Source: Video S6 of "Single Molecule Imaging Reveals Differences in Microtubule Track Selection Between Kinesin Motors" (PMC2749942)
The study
The authors image kinesin motors and their vesicle cargoes in living cells and ask how their movement relates to the different microtubule populations present, such as dynamic microtubules and stable ones marked by chemical modifications of tubulin.

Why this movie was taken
It looks at a cargo rather than single motors. A live COS cell expresses VSVG-GFP (green), a temperature-sensitive viral membrane protein treated in the paper as a Kinesin-1 cargo. The cell was kept overnight at 39°C to hold the protein in the ER, then moved to 33°C to release it through the Golgi towards the plasma membrane; filming is 2 h after the shift. Wide-field microscopy, 100× objective, one image per second, clock 0 to 29 s. Red is acetylated α-tubulin, a mark of stable microtubules: one still image of the same cell, fixed and antibody-stained after filming and laid under every frame, so red cannot change and may be slightly displaced by fixation. Single merged panel; the length of the yellow scale bar is not stated for the movie.

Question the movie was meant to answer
How do VSVG-GFP vesicles move, and where are their paths relative to acetylated microtubules?

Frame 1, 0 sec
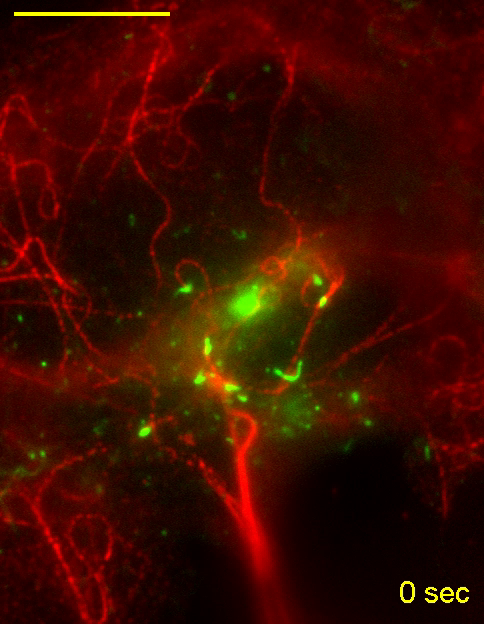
This COS cell is caught in the act of secretion. At 39°C VSVG-GFP misfolds and stays in the ER; at 33°C it folds, passes through the Golgi and leaves in membrane carriers bound for the plasma membrane. In other studies, kinesins pull such carriers, often as stretched tubules, toward microtubule plus ends, which mostly point outward. The tracks differ: most microtubules in a COS cell turn over quickly, while a minority are long-lived and become acetylated. Kinesin-1 has been reported to prefer modified microtubules, so the test is whether its cargo follows them.

Two hours after release, much of the VSVG has apparently left the ER: no clear reticular pattern remains, and the protein sits in a bright compact central mass with a surrounding haze, probably Golgi, and in scattered puncta and short tubules. One carrier is drawn into a bent tubule where an acetylated microtubule curves, a shape suggesting pulling along a track. Several others lie on or beside acetylated microtubules near the Golgi, but many peripheral puncta have none beneath them and may be on unlabelled microtubules or unattached. The acetylated array is sparse, curled and looped, so following it should give distinctively curved paths. Overlap in one wide-field frame cannot establish attachment; movement must.

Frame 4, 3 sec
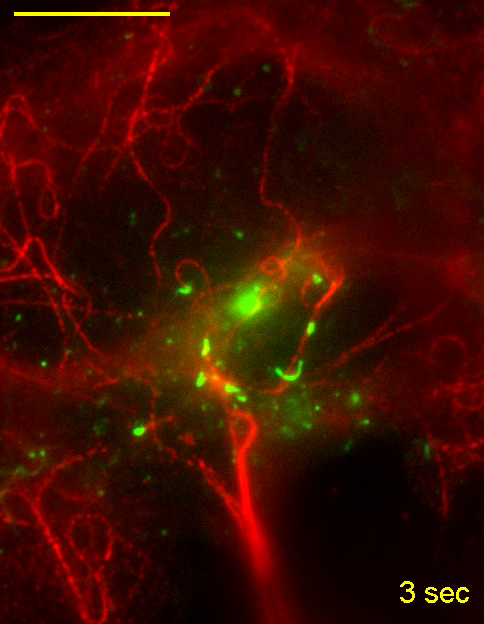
One carrier now gives the movement evidence that overlap alone could not. Beside the Golgi, a VSVG carrier that sat on an acetylated microtubule at 0 s stretches along it by 1 s, makes its largest step by 2 s and continues more slowly to 3 s, staying on the line of that microtubule as it heads toward the bent tubule. Directed travel parallel to the filament suggests motor-driven transport. Kinesin-1 is a plausible motor, but the microtubule's polarity is not visible, so dynein is not excluded, and an unlabelled microtubule could run alongside.

Most other bright carriers near the Golgi barely move, including several touching acetylated microtubules, so lying on such a track does not ensure transport; they may be tethered or lack active motors. The bent tubule also stays put, so its shape alone does not show active pulling. Another carrier, below the Golgi, shifts slightly away from a short acetylated segment, too little to define its track.

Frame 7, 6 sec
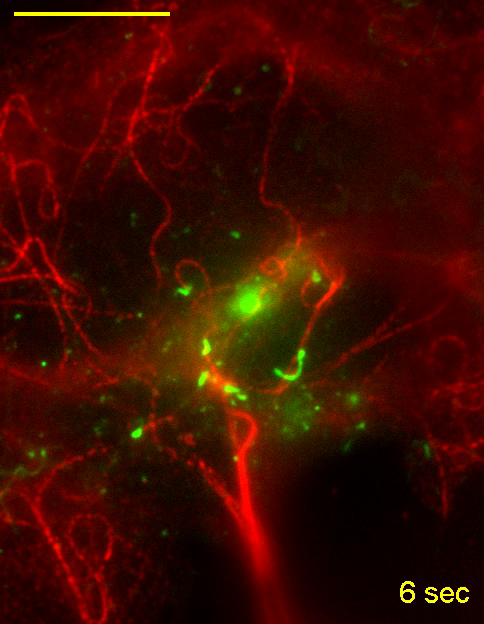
The same VSVG carrier keeps travelling along the acetylated microtubule beside the Golgi and, by 6 s, reaches the near end of the bent tubule. It has now advanced in one direction for six seconds without visibly reversing, which strengthens the case for motor-driven transport over diffusion, though it still does not separate Kinesin-1 from dynein. Its steps shorten from 3 to 6 s, so it slows as it nears the tubule, perhaps because membrane already on the track obstructs it or because the motors meet more drag.

The two now touch, but both outlines remain distinct, so this is contact rather than demonstrated fusion. At the meeting point, the carrier and the tubule arm sit slightly to one side of the acetylated line; fixation could have shifted the microtubule, or an unlabelled one may run alongside. Most other bright carriers near the Golgi stay almost in place, so transport remains selective even among cargoes touching acetylated tracks.

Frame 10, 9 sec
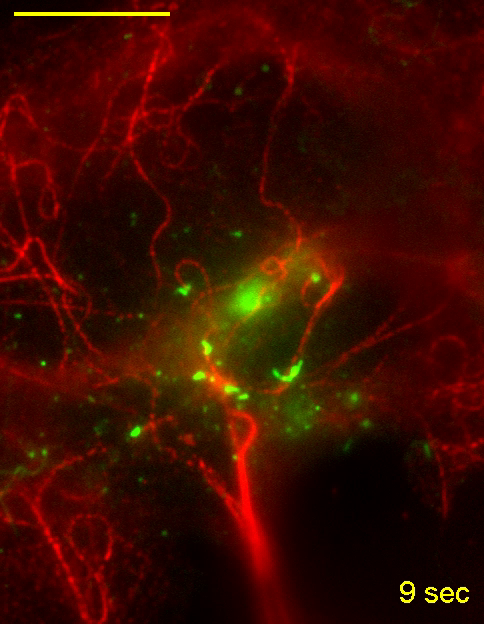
The travelling VSVG carrier moves past first contact and slides along the near arm of the bent tubule. Its bright mass advances in small, fairly even steps from 6 to 9 s, ending close to the bend, with a thin membrane tail behind it. A leading bulk with a drawn-out tail suggests pulling from the front against drag or a lingering attachment, though the tail could equally be part of the tubule's arm. The tubule's far tip hardly moves, so the carrier is passing along or joining it rather than pushing it forward. Their outlines now overlap too closely to separate, which leaves fusion possible but unproven.

The mass now lies nearer the acetylated microtubule than at 6 s, which supports a path along that track through the start of its curve. On the opposite side of the Golgi region, another carrier pivots and shifts slightly beside the acetylated cluster, perhaps held at one end, without making a clear run.

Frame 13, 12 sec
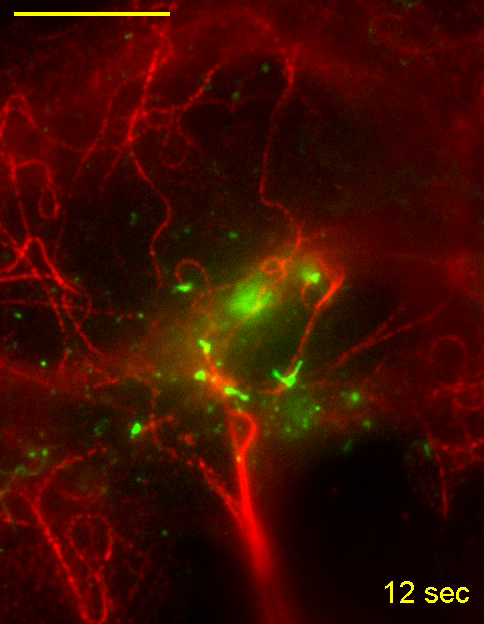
The VSVG bulk completes its slide along the near arm and gathers at the bend by 12 s, while the trailing end stays almost where it was at 9 s. What remains is a V with thin membrane arms on either side of a bright corner. Because the bulk moves but the tail does not follow, the membrane is probably stretching from a held rear end, or flowing along a tubule already there. Apparent continuity now makes joining more likely, though wide-field overlap could mimic it. The corner also sharpens toward the curved acetylated microtubule, as expected if motors pull there, but the bulk has not yet rounded the curve.

At the start of the acetylated track, a second, hazy VSVG membrane comes to lie against a resident carrier at 11 s, after a diffuse streak leads toward it at 10 s; it has probably slid in from out of focus. Farther out in the cytoplasm, a small carrier that had been lying on an acetylated microtubule turns off it and starts across a gap at 11–12 s, so a cargo can leave a stable track. Below the Golgi, two neighbouring carriers beside the acetylated bundle touch or are bridged, as they were even more closely at 7 s, so this contact comes and goes. Another, at the end of a curled acetylated microtubule, straightens from a bent shape without travelling.

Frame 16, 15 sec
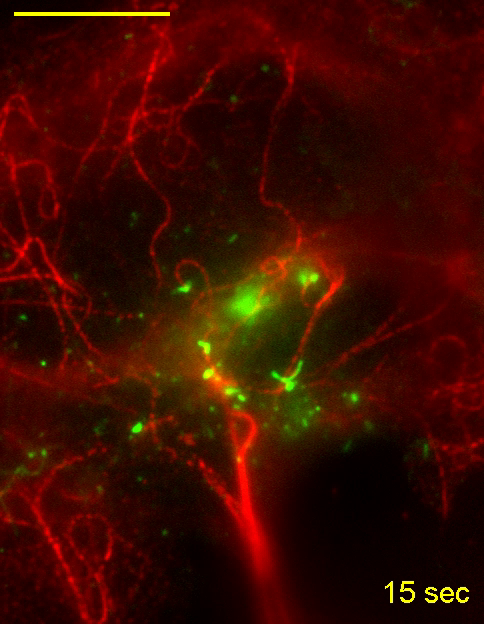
The leading carrier's transport pauses: its VSVG bulk remains at the bend, edging outward while both arm tips stay almost fixed. The sharp V becomes a curved strand with the bulk protruding below it. This suggests an anchored tubule under local pull, or a carrier passing around it. The bulk is again partly distinguishable from the strand, which weakens the case for joining made at 12 s. It has still not rounded the curve.

The Golgi sends out a faint VSVG tubule, clear at 14 s and dimmer by 15 s, on the side facing the bundle. Its tip reaches a dim spot that was already there from 9 s. Motors may be drawing membrane out on an unlabelled track, though a tubule moving into focus would look the same. The small carrier that left its acetylated microtubule crosses the gap in a few directed steps and reaches another acetylated microtubule at 15 s, with none visible along most of its path, so an unlabelled microtubule probably carried it.

Beside the acetylated bundle, a formerly quiet carrier moves a short distance toward and onto it; motor capture is plausible, but so is local drift. The neighbouring carriers below stay close, with a thinner join. Across the Golgi, the resident carrier and the membrane that arrived at 11 s now lie as two distinct lobes, which needs no fission.

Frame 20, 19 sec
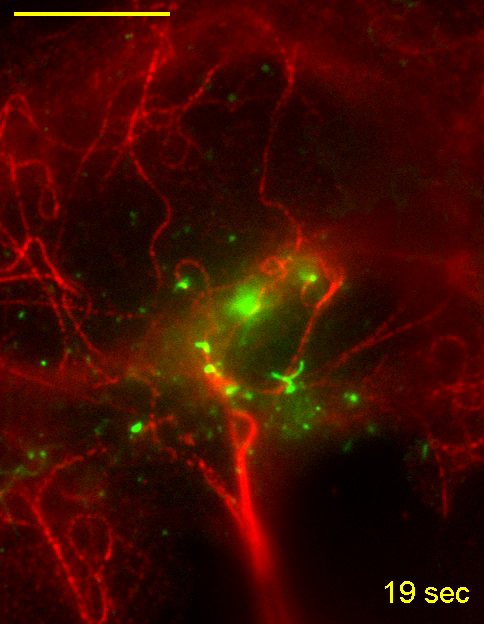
The leading carrier stays stalled at the bend. Its VSVG bulk creeps slowly outward from the curved strand, more than ten times slower than its earlier run, joined by a narrow neck while both arm tips remain fixed. Motors may be pulling against an anchored membrane, but a separate carrier snagged across the strand would look similar.

The Golgi's faint tubule, almost lost at 16 s, is clear again from 17 to 19 s along the same line, with no clear acetylated microtubule beneath it. Its return in place suggests that membrane thinned and refilled on one path, or that it left focus and came back.

The thick acetylated bundle now carries visible traffic. A small VSVG punctum that had rested on it makes one quick step away from the Golgi by 16 s, pauses, then steps partly back by 19 s. Such back-and-forth steps along one line fit opposing motors on the bundle, although unlabelled microtubules may be bundled with it. At 19 s a faint new VSVG punctum appears at the start of the acetylated microtubule that the lead carrier used.

At the Golgi end of the bundle, one carrier edges along it toward the Golgi, while the smaller of the two neighbours slips away and dims. Across the Golgi, the membrane that arrived at 11 s fades again, probably leaving focus.

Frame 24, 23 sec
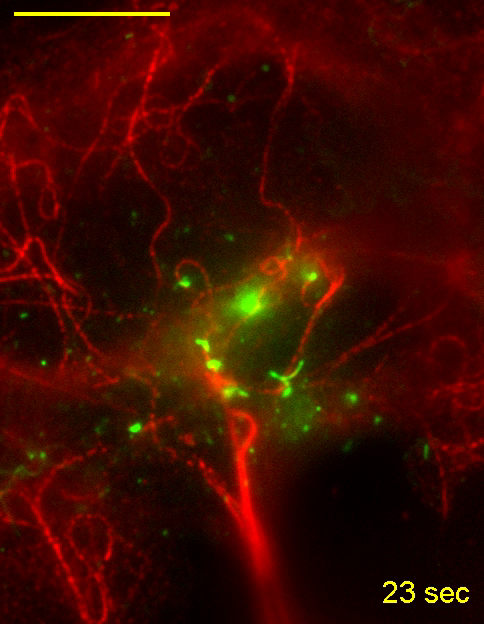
A second VSVG carrier now runs along the same acetylated microtubule as the first, in the same direction. It is much fainter, a small punctum that sometimes shows as a pair; it starts slowly at the upper end of the track, then speeds up after 22 s and is well down the straight stretch by 23 s. Repeated use of one line in one direction makes a chance overlap unlikely and suggests that this stable microtubule, or another lying along it, is a working track of fixed polarity. The motor remains unknown.

The leading carrier is still held at the bend; its bulk creeps outward on its narrow neck while the strand's arms barely move, which fits motors working against a tether or a snag. The Golgi's tubule persists to 20 s and is lost by 21 s. The dim spot left at its tip was there before the tubule appeared, so it is not evidence of a released carrier.

On the acetylated bundle, the punctum that had stepped back moves away from the Golgi again from 21 to 23 s. Farther toward the Golgi, the smaller of the two neighbouring carriers stands clearly apart at 20 s, then turns back, elongates and touches its neighbour by 22 s. Elastic recoil through a thin membrane link, opposing motors or local drift could each cause this.

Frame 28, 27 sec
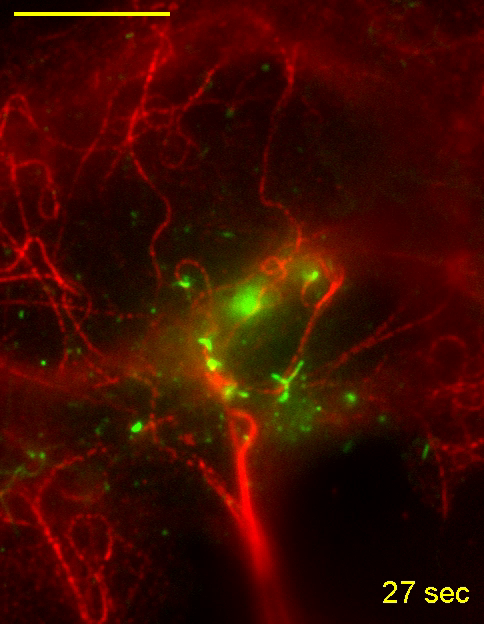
The second VSVG carrier finishes its run along the acetylated microtubule, reaching the near arm of the bent tubule by 25 s and lying on the acetylated line beside that arm at 26 s, before it can no longer be followed. Its fast stretch, from 22 to 25 s, is about one and a half times as fast as the lead carrier's run and never reverses. A smaller load, more motors or a different motor could explain the difference. Unlike the lead carrier, it stays on the acetylated line at the start of the curve rather than following the VSVG arm.

The leading carrier remains trapped at the bend. From 24 to 27 s the curved strand sharpens into a Y as its corner shifts slightly toward the bulk, while the outer tips hold. Bulk and corner moving together favours a physical link under tension over simple overlap. The bulk inches across and off the acetylated microtubule rather than around it, so the pull, if motor-driven, may involve an unlabelled track.

Beside the looped end of the acetylated bundle, a small VSVG punctum moves a short way toward the Golgi, fastest from 23 to 25 s, and comes to lie on the loop. Dynein is plausible, but so is kinesin on an oppositely oriented microtubule, or drift. The two neighbouring carriers part at 24 s, touch at 25 s and part again by 26 s, so their contacts remain transient.

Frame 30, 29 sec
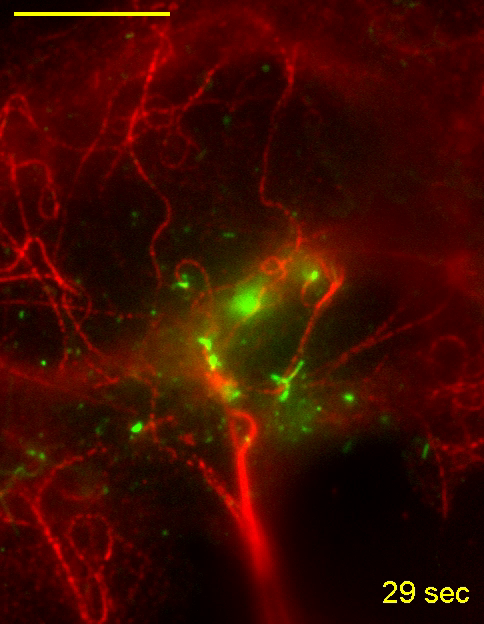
Acetylated tracks keep gathering VSVG membrane as the movie ends. At the upper end of the microtubule used by both runs, a thin, faint strand lengthens along the track from 27 to 29 s, as if another tubule were being drawn onto it, though membrane entering focus could look similar. On the thick bundle, the punctum that had moved outward shifts farther from the Golgi, while the one on the loop stays. A peripheral carrier gives the opposite result: having crossed an acetylated microtubule, it moves on by 29 s with none beneath it, so it probably follows an unlabelled track.

The small carrier beside the bundle abuts its larger neighbour again at 28–29 s. Repeated return favours a thin elastic membrane link or opposing motors, though fusion is still not shown. Just above, another carrier lengthens along the bundle toward the next one without travelling. The Y-shaped membrane barely changes, so its bulk ends the movie held at the bend.

Overall, the clearest evidence is two separate one-way runs along the same acetylated microtubule, which shows that such a track can coincide with a repeated cargo path. Most bright carriers stayed nearly still even when touching acetylated tracks, and some moved where none was visible. This cell therefore supports transport along stable microtubules but cannot show a general preference, or that Kinesin-1 was the motor, because unlabelled microtubules and motors are not seen.

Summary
Two hours after release from the ER, this COS cell holds VSVG-GFP in a bright, probably Golgi, mass and in scattered puncta and short tubules. In other studies, motors carry such membranes along microtubules toward the cell surface, Kinesin-1 among them (PMC7710357). Here, one bright carrier runs from 0 to 6 s without reversal along an acetylated microtubule beside the Golgi, fastest by 2 s, then slows as it touches a bent VSVG tubule. From 6 to 12 s its bulk slides along the tubule's near arm to the bend. It then stalls, creeping outward on a narrow neck and drawing the strand into a Y by 27 s, as if membrane were pulled against an anchor. From 19 to 26 s a second, much fainter carrier follows the same microtubule in the same direction, faster over its main stretch. The Golgi extends a faint tubule at 14–20 s that disappears by 21 s. Small puncta step both ways along the thick acetylated bundle (15–29 s). Most bright carriers stay nearly in place. Surface delivery and complete carrier release from the Golgi are not seen.

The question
The movie answers partly. VSVG carriers move unevenly: short, directed runs and steps separate long pauses, and most bright carriers barely move. Two runs (0–6 s and 19–26 s) follow the same acetylated microtubule in the same direction; this repeat is the best evidence that a stable track can carry this cargo. Steps along the acetylated bundle (15–29 s) are weaker support. Against a simple rule, many carriers touching acetylated microtubules stay still, the lead bulk edges off its track (23–27 s), one small carrier crosses a gap between acetylated microtubules (11–15 s), and a peripheral one moves on past an acetylated crossing (26–29 s). Two runs on one filament cannot establish preference, and neither unlabelled microtubules nor the motor is visible. Acetylation alone does not change Kinesin-1 speed or run length in vitro (PMC3411631), so it is safest to read it here as a mark of stable tracks.

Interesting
1. The lead carrier stalls where its acetylated track curves and another VSVG membrane lies. Curvature, a microtubule crossing or a membrane obstacle could hold it; the smaller second carrier still reaches the start of the curve beside that membrane. The stall is clear; its cause is uncertain. Imaging all microtubules live, and comparing pauses at bends, crossings and occupied sites, would separate these.

2. Two neighbouring carriers beside the bundle repeatedly touch and part: closest at 7 s and again at 12 s, clearly apart at 20 s, touching at 22–23 s, apart at 24 s, touching at 25 s, apart at 26–27 s and touching at 28–29 s. A thin elastic membrane link or opposing motors could explain this; confidence is low to moderate. Super-resolution imaging, photobleaching one carrier to test for exchange, and motor inhibition would help.

3. One acetylated microtubule is used twice in one direction, and a faint strand lengthens along its upper end at 27–29 s, so a few stable tracks may serve as repeated routes. This track curves around the Golgi region instead of heading straight outward, so it may redistribute cargo locally before export. The repeat is clear; the function is speculative, with polarity unknown. Tracking many carriers for longer with a plus-end marker such as EB3, plus separate Kinesin-1 and dynein inhibition, would test it.

